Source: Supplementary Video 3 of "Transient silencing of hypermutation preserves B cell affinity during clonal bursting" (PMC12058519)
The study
The authors examine how mouse germinal-centre (GC) B cells divide and mutate their antibody genes, using a live reporter of the cell-cycle kinase CDK2.

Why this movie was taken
It is the untreated condition (label "No treatment"), for comparison with mice given anti-DEC-OVA, which drives GC B cell proliferation. It is intravital imaging through a window over the inguinal lymph node of an anaesthetised, immunized mouse; a minor fraction of the GC B cells carry the reporters. Green: H2B-GFP, chromatin/nuclei. Red: DHB-tdTomato, in the nucleus when CDK2 activity is low and moving to the cytoplasm as it rises; overlap looks yellow-orange. Single panel, first a wide field (scale bar 40 µm), later a closer view (10 µm) with white arrowheads added by the authors. Methods give z-stacks of 20 slices 5 µm apart, one per minute; the printed clock runs from 0:00:00 to 0:42:29 in the last usable frame. Whether the clock runs continuously is unsure.

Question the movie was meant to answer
Where is the CDK2 reporter in GC B cells around cell division without treatment, and does its location change over time?

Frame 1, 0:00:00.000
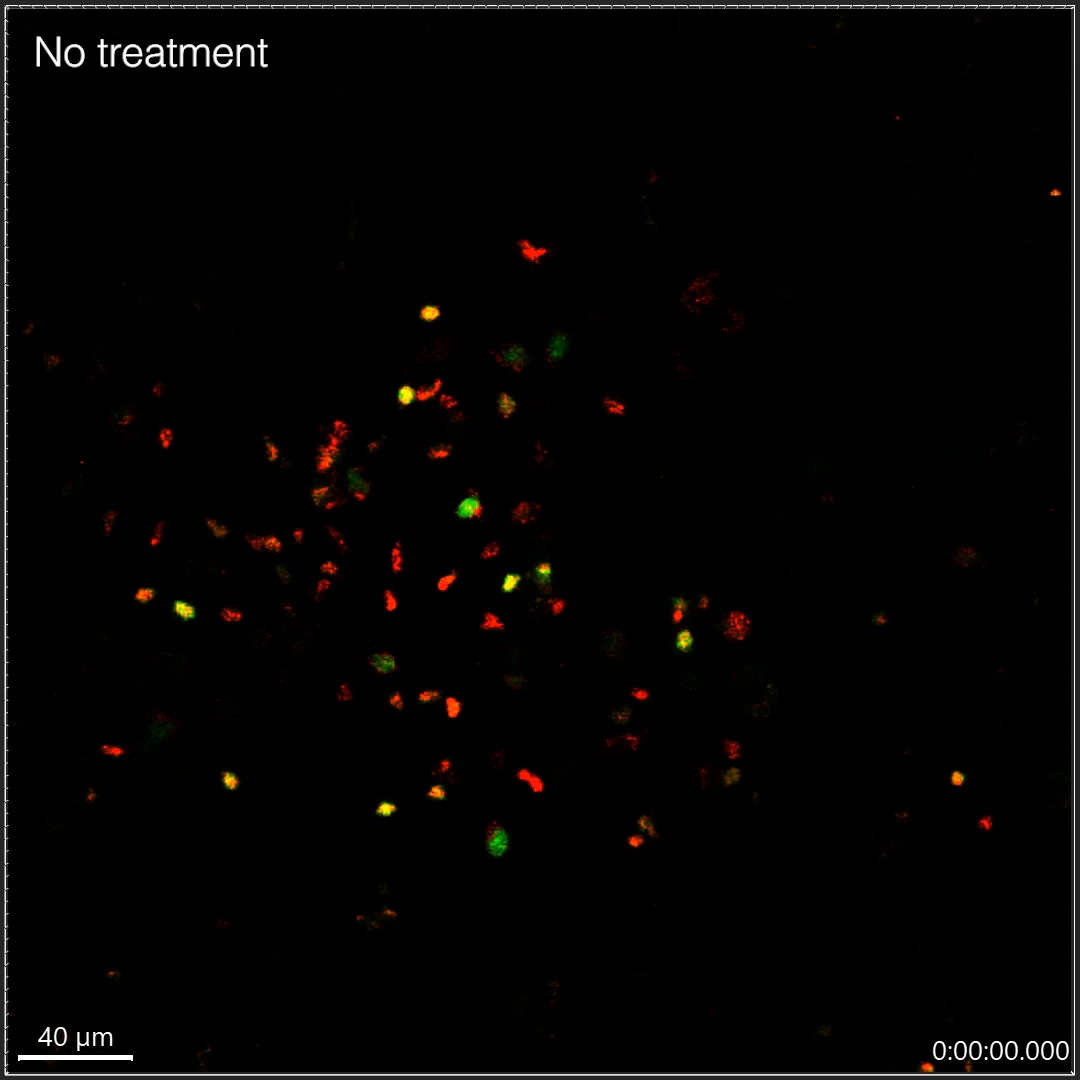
The germinal centre (GC) is a transient structure in a lymph-node follicle where B cells mutate their antibody genes and compete for antigen and T-cell help. From other work, selected cells in the light zone receive help from follicular T cells, then move to the dark zone and divide, often repeatedly; the mutating enzyme AID is thought to act mainly in early G1, so the time a cell spends at low CDK2 between divisions matters. DHB-tdTomato reports this: CDK2 phosphorylation drives it out of the nucleus, which H2B-GFP marks. Without anti-DEC-OVA boosting T-cell help, the test is where DHB goes around mitosis.

The labelled cells form a loose cluster about 200 µm or more across, probably the GC, and are unsynchronised. Several compact nuclei hold H2B and DHB together, so CDK2 is low, as in G0 or early G1. A few larger nuclei have H2B dominating, with DHB weak or confined to one edge, suggesting higher CDK2 in S or G2, though a neighbour could supply that edge signal. Many irregular bodies show DHB with little H2B; they may be cells with weak H2B-GFP, or debris or autofluorescence in macrophages, so I would not stage them. No division is identifiable yet.

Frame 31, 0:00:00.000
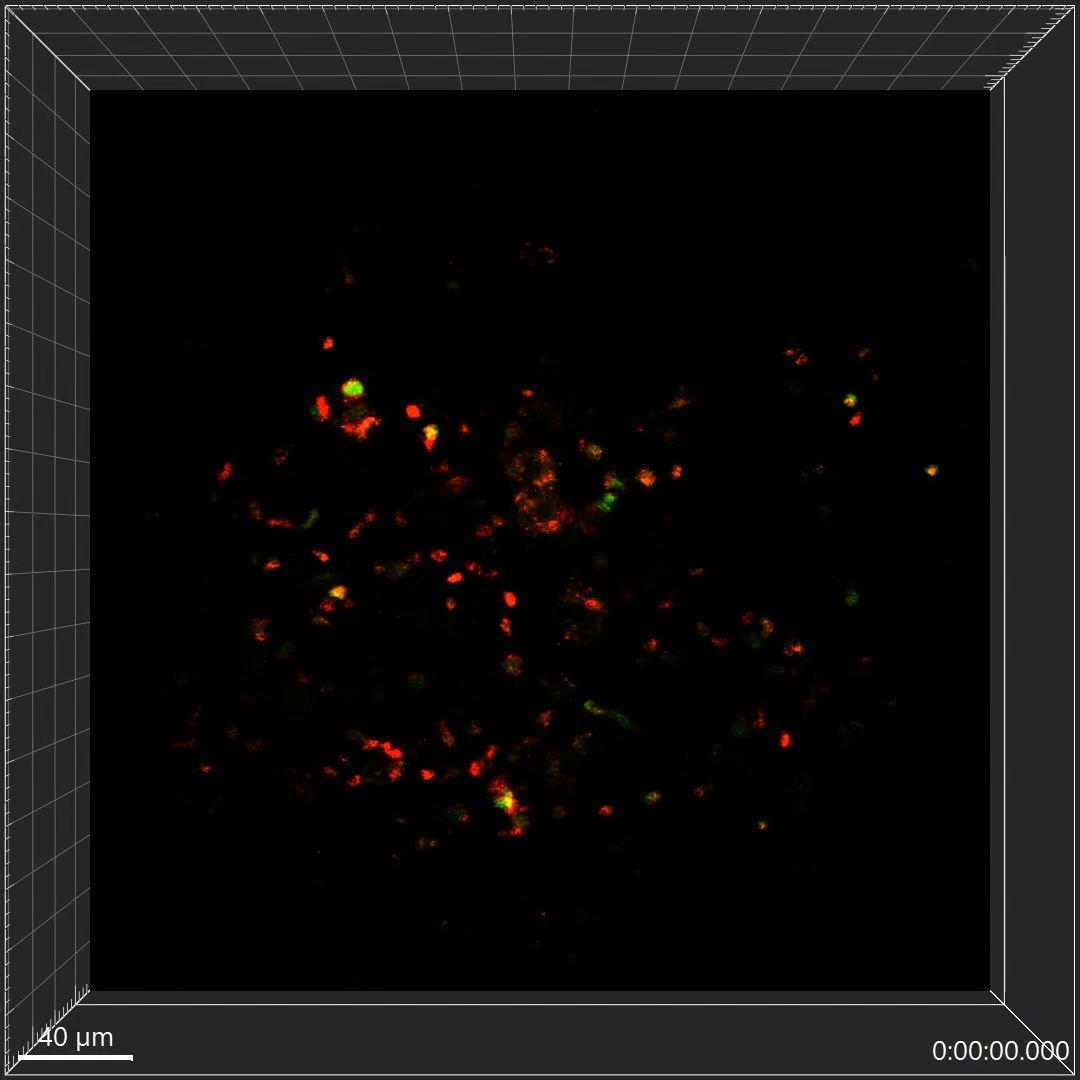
No biological time has passed: the clock still reads zero, and the view has moved deeper through one stack, so cells that appear or vanish are at other depths rather than migrating, dying or switching CDK2 state. The labelled population is a three-dimensional cluster, which fits a germinal centre. Its cells remain unsynchronised with depth: some nuclei hold H2B and DHB together, as expected at low CDK2, while a few are H2B-dominated, including a bright one beside DHB-rich material at the upper left edge of the cluster. The sparser signal at the deepest level may simply reflect light scattering.

Deeper in, large granular bodies appear, the clearest roughly 25 by 35 µm, far bigger than a B cell and speckled mostly with DHB-channel signal. They are probably tingible-body macrophages holding engulfed apoptotic cells or autofluorescent material. This strengthens the earlier macrophage suggestion for granular bodies, but leaves the compact DHB-bright ones unexplained. Adjacent nuclei in a still volume cannot establish a division.

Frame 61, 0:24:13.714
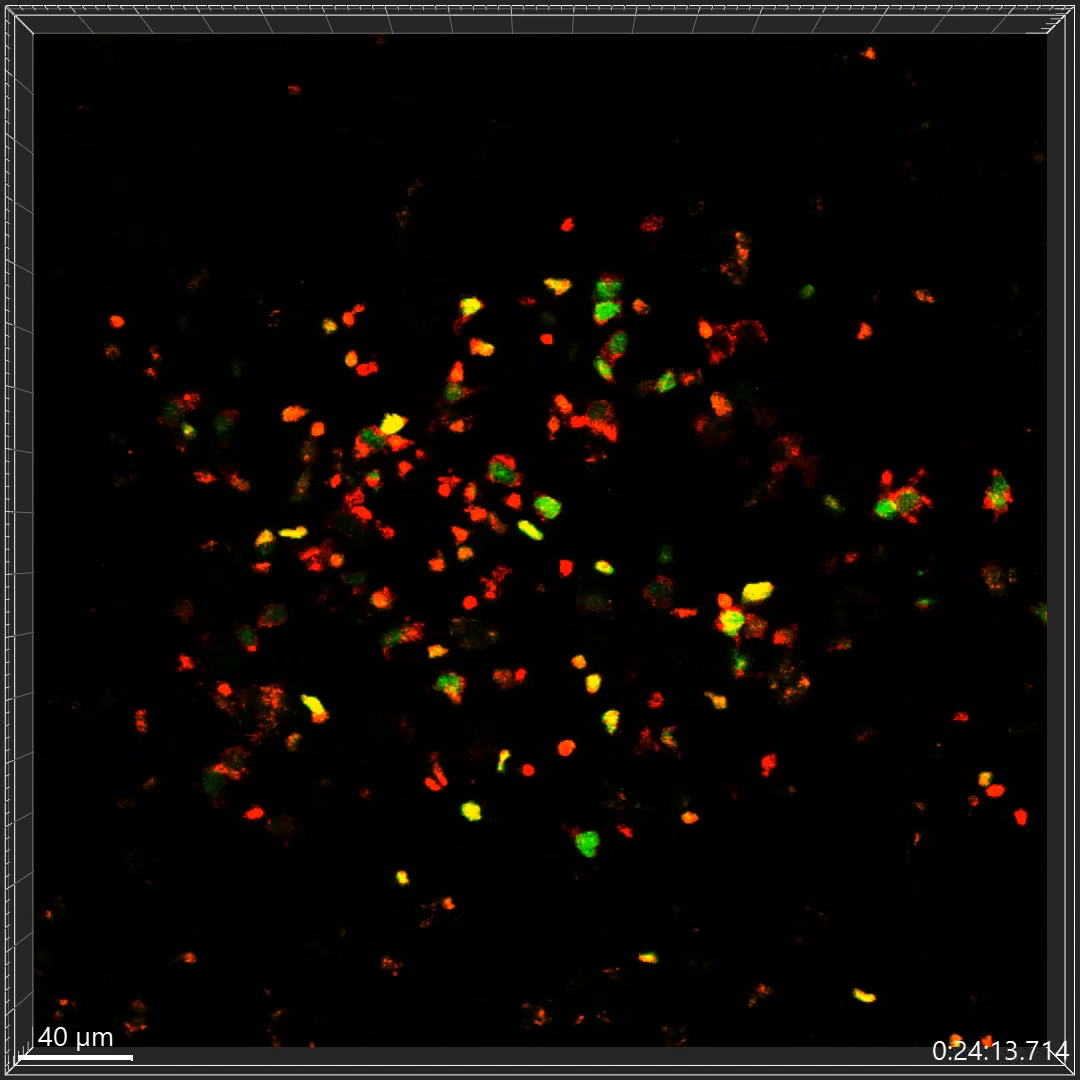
The GC B cells are migrating within a loosely stable cluster while staying at mixed cell-cycle stages. The view returns to a shallower level at clock zero, which restores part of the signal; both reporters then brighten together by nearly half over the first 16 minutes at one viewing level, more likely tissue drifting in depth than reporter induction. Small, often elongated cells keep changing shape and neighbours over minutes, which suggests active crawling. This revises my earlier caution: many compact DHB-bright bodies are probably living cells with weak H2B-GFP, although stationary granular ones still fit macrophages. Several small cells hold H2B and DHB together, consistent with low CDK2.

Larger cells show H2B nuclei with DHB around them. One near the cluster centre and another at its lower edge keep this pattern from about 4 to 24 minutes, shifting mainly with a shared tissue drift. That persistence weakens the neighbour explanation and supports sustained high CDK2, probably S or G2. Two H2B-rich nuclei now touch near the upper edge, but neither a mitotic figure nor their parentage is resolved, so I would not call a division.

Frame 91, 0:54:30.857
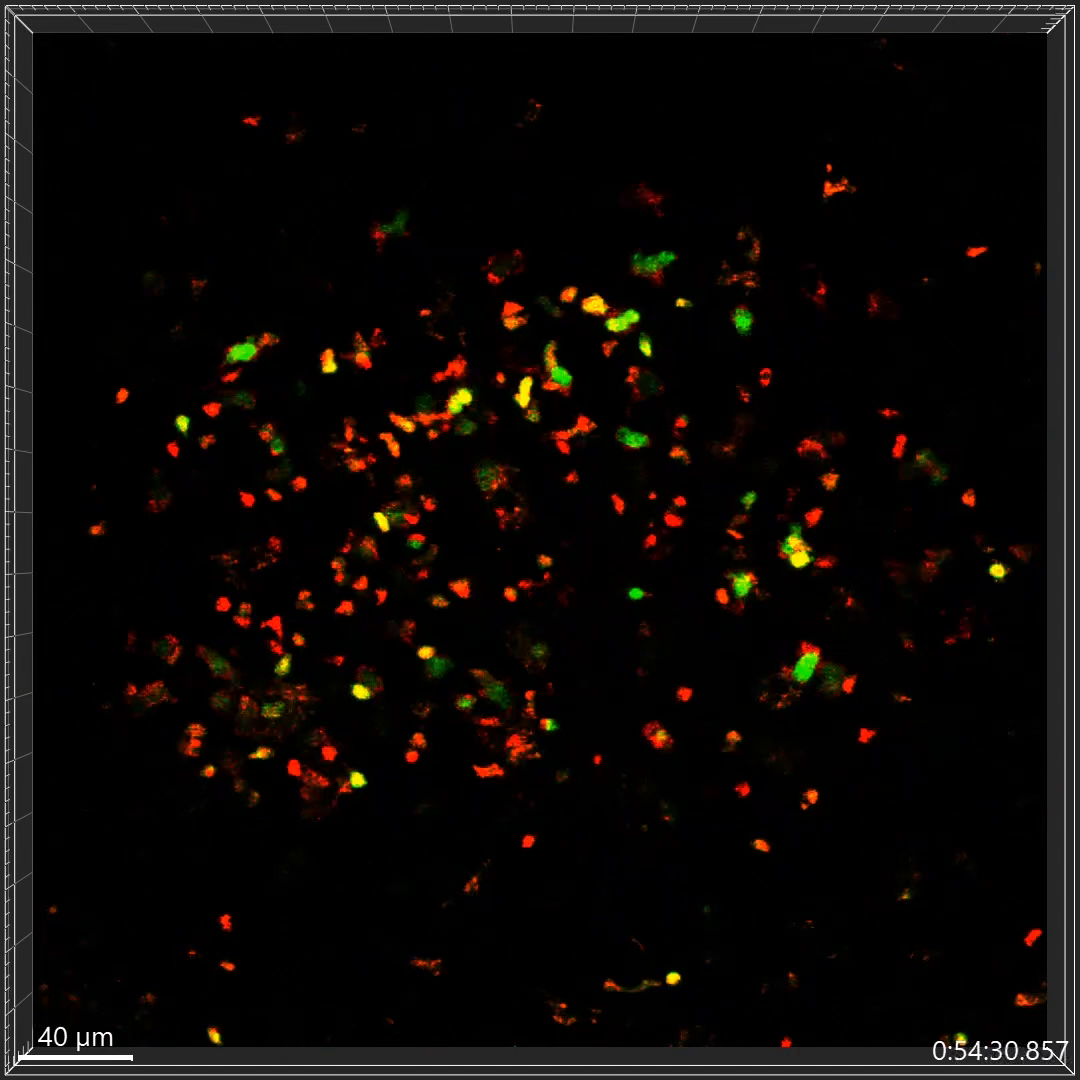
The germinal centre looks steady over these 30 minutes: individual B cells keep moving and changing shape, but the population stays clustered and unsynchronised, with no wave of DHB export. Compact cells holding H2B and DHB together still mix with larger H2B-dominated cells. This fits untreated cells entering the cycle individually as T-cell help reaches them, though help itself is not visible. Near the lower margin, one body with both reporters trails a process of roughly 20 µm, perhaps the stretched tail of a crawling cell.

The H2B-dominated cell at the cluster's lower edge keeps that pattern until about 50 minutes, fades at 52 and is then lost; no pair replaces it, so it more likely left the imaged volume than divided. The central cell I called high-CDK2 barely moves while its neighbours crawl, and now looks dim and granular, so I withdraw its staging: it may be a macrophage. At the upper edge the two touching nuclei overlap and cannot be traced separately, but one H2B-rich nucleus there becomes large and round by 40 minutes. By 54 minutes its H2B is a band roughly 12 by 6 µm overlapping DHB, possibly chromosomes gathering for mitosis, though overlap with a neighbour is not excluded.

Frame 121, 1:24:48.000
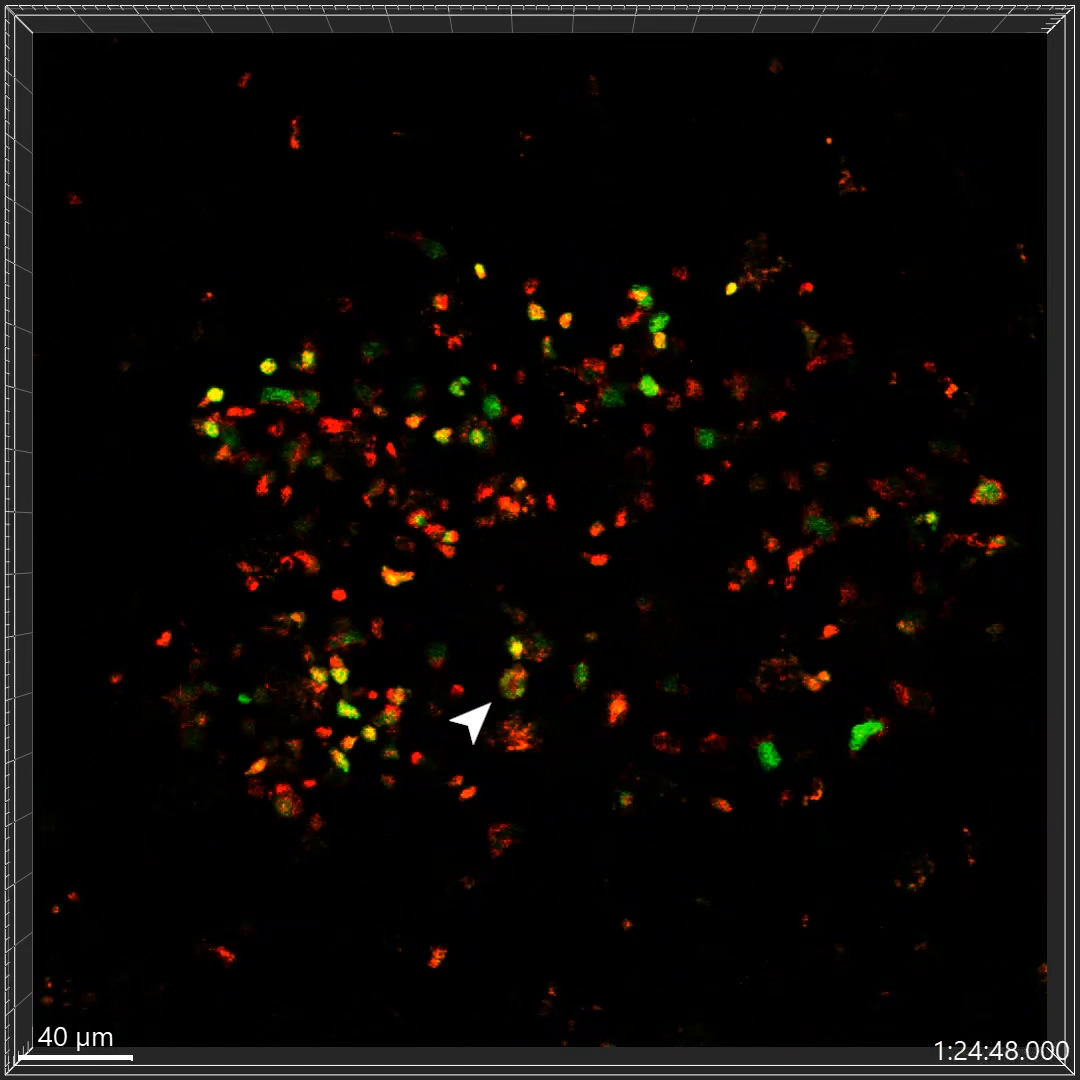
A GC B cell near the upper edge of the cluster very probably divides, the first convincing case. At 56–58 min the arrowed cell's H2B forms a ring 9–11 µm across with an empty centre, consistent with prometaphase or metaphase chromosomes viewed down the spindle axis. It is still one round body, nearly filled in, at 1:00:34. By 1:02:35 two H2B bodies about 7 µm long sit there with centres under 8 µm apart, as expected if sister chromatids had parted within that two-minute interval; anaphase itself is not resolved. The pair drifts apart to about 12 µm by 1:13 and stays traceable to about 1:19. DHB is dim in both, and what there is overlaps H2B at least as much as it surrounds it, so weak DHB expression prevents a CDK2 reading. Crowding then makes daughter identity less certain.

At 1:25 the authors mark another cell, a body about 10 by 8 µm where H2B and DHB overlap. Its H2B now looks hollow with DHB in the centre, so it may be entering mitosis, but I see no plate. Elsewhere, cells keep crawling at mixed reporter states, so this division looks individual rather than part of a synchronous wave.

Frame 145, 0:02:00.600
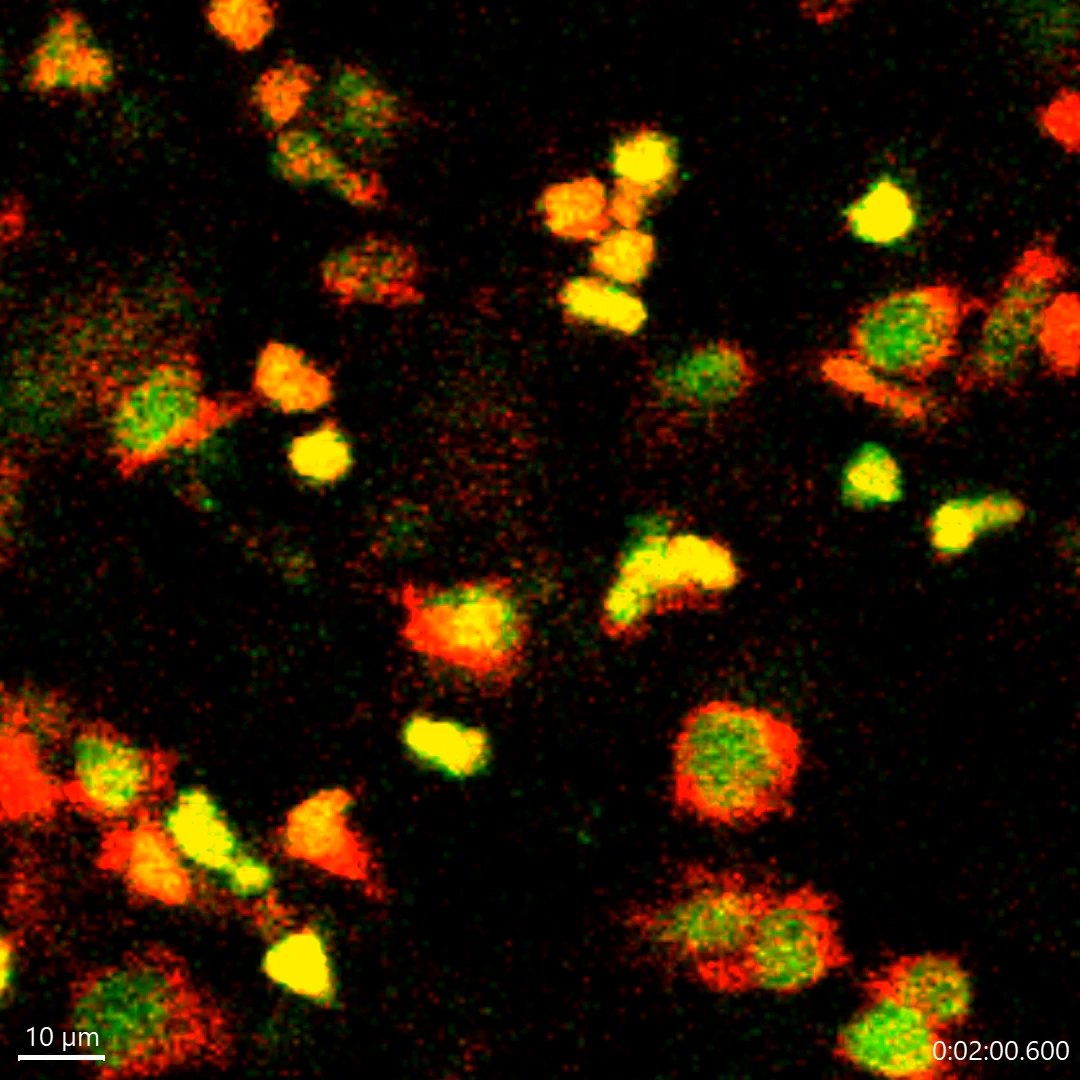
Before the view changes, the second arrowed GC B cell probably divides. Its H2B stays hollow around a DHB-rich centre at 1:27, rounds up at 1:31 and lengthens at 1:33; by 1:35 two H2B bodies of 5–6 µm lie nearly 9 µm apart with DHB between them, and they still do at 1:37. DHB overlaps these bodies less than it did the parent's H2B, as expected of compact chromatin. Crowding hides the daughters from 1:39, and overlap remains possible. The wide cluster is otherwise unsynchronised. An H2B-rich pair that leaves its upper edge from 1:27 to 1:45 without a clear rise in nuclear DHB may be the earlier division's daughters, though a swap in the crowd is possible.

At this closer view, whose clock has restarted, cells cannot be matched to the earlier ones. One rounded cell about 15 µm across encloses a large H2B nucleus in a clear DHB rim, so CDK2 has probably driven export, as in S or G2. Compact bodies of 6–8 µm hold both markers together, consistent with low CDK2 in G0 or early G1, though saturation could hide a thin rim and some may be dying cells. Others have DHB in both compartments, suggesting intermediate activity. Touching rimmed cells could be sisters or neighbours.

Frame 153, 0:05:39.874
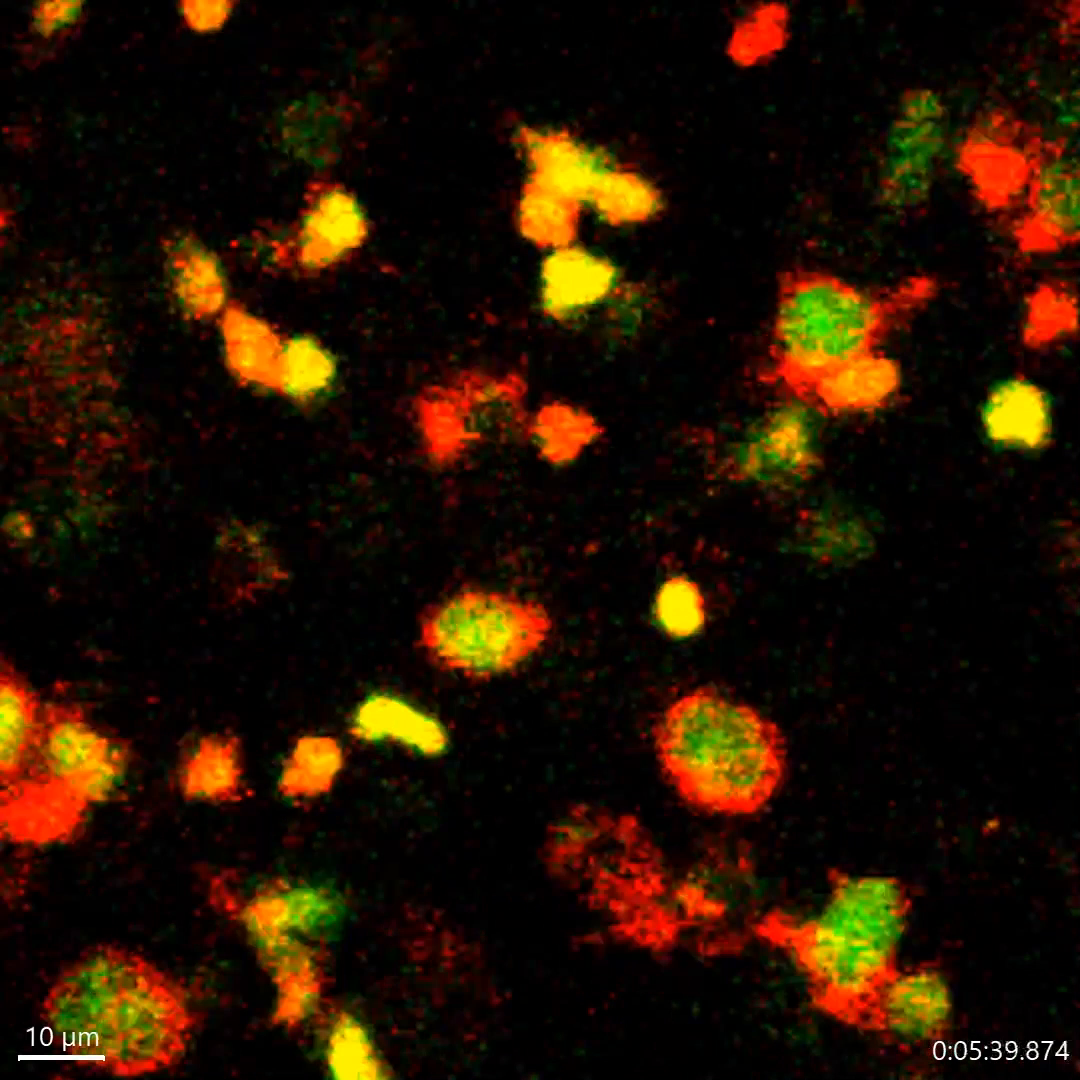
CDK2 state stays stable in individual GC B cells while they crawl, which fits kinase activity shifting over hours but motility over minutes. The large rounded cell briefly stretches into a teardrop, then rounds up almost in place, keeping its H2B nucleus inside a DHB rim throughout. The upper rimmed cell moves about 9 µm sideways with a DHB-filled process behind it, probably a contractile tail. Both therefore probably remain in S or G2, and cell-shape change alone has not altered their DHB export.

Compact cells holding H2B and DHB together also move and change shape, and the upper group rearranges while staying in contact, so most are probably living low-CDK2 cells rather than dying ones. One correction: the one-sided DHB on the central cell came at least partly from a neighbour, which separates by 3:50 and leaves a cell with a thinner rim. The touching rimmed pair loses its clear H2B nuclei, probably by leaving the imaged depth, so sisterhood stays unproven. I see no division.

